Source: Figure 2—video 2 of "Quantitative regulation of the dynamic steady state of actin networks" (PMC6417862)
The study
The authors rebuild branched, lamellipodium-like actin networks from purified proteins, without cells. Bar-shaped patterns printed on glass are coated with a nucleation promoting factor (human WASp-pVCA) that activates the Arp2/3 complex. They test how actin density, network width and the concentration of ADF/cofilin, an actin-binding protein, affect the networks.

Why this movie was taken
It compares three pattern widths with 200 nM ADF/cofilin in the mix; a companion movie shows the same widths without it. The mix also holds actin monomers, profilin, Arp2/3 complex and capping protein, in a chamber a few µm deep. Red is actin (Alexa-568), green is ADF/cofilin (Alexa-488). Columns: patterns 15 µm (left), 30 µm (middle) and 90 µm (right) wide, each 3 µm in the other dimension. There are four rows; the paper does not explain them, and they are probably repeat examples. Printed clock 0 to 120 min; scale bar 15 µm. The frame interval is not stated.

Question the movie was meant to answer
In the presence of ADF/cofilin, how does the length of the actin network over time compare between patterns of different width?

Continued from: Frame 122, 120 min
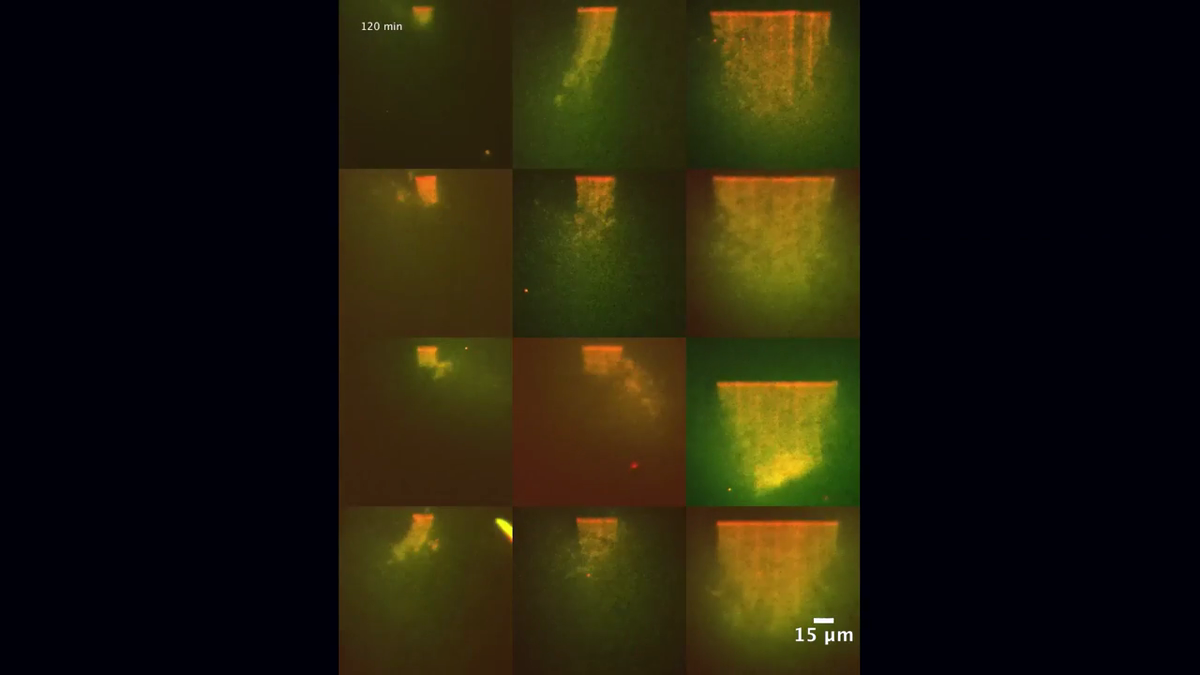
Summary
Each WASp-pVCA bar activates Arp2/3 complex, so new branched actin assembles at the bar and pushes older actin outward. ADF/cofilin decorates that older actin and, as known from other work, severs and debranches it; length reflects the contest between the two. From 0 to 12 min, assembly dominated at every width, wide networks lagging slightly. By 26–40 min, most narrow networks slowed and lost their outer ends, while wide ones kept elongating. From 56 to 88 min, narrow networks fluctuated around 20–35 µm of dense actin, and medium ones frayed, cracked and shed pieces. Intact wide networks reached about 70–75 µm at 88 min, but their outer mesh was thinning. By 104–120 min, intact wide networks stalled near 75–85 µm, and narrow ones mostly fell to dense bases of about 10–20 µm. Actin near the bars still moved outward at roughly 0.4–0.9 µm/min late on, so assembly continued, though dwindling monomer may have slowed it.

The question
With ADF/cofilin, networks start at similar lengths, but wider ones grow for longer and end up longer. At 12 min wide ones have no lead; 26–40 min show the divergence beginning, and 72–120 min show it clearly. The movie answers clearly for narrow versus wide networks, and partly for medium ones, which match wide ones until about 40 min and end anywhere from a base under 20 µm to about 60 µm. In the companion movie without ADF/cofilin, all networks still lengthen at 36 min, none breaks, and narrow ones are the longest; wider networks grow more slowly in related work through monomer depletion [PMC5608943]. So the width order reverses with ADF/cofilin, and the cause lies in disassembly. Local ADF/cofilin depletion by wide networks is plausible but untested: decoration rises slightly less with distance in wide networks, yet ADF/cofilin per actin near the bar falls at every width. Only four examples per width are shown, and wide networks stall too late to prove a steady state.

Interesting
1. Medium and narrow networks lose whole sections, clearest at 104–120 min. Severing may push the mesh below a connectivity threshold, so pieces fail together; a shared sideways flow probably helps, but narrow networks without ADF/cofilin bend and do not break. Breakage is clear; the threshold is a guess. Test by pulling networks with known force while varying ADF/cofilin dose.

2. In the formerly split wide network, the old wedge stays brighter in actin and ADF/cofilin than the younger mesh behind it, and keeps moving outward through 120 min. Early actin may have been denser and so slower to dismantle, since mesh made later is dimmer at all widths, or it was compacted during capture. The contrast is clear, the cause uncertain. Test by pulse-labelling actin with a second dye and measuring density by age.

3. Actin-rich lengthwise streaks, present in the top wide network by 26 min, persist as the surrounding mesh thins from 72 min. Similar streaks form without ADF/cofilin, so they probably arise in assembly, perhaps where WASp-pVCA is denser. Bundling could also protect them; fascin bundles resist cofilin [PMC10949937], though no fascin is listed here. Confidence is moderate, from one strong example. Test by imaging labelled WASp-pVCA and Arp2/3 complex, or printing density stripes.

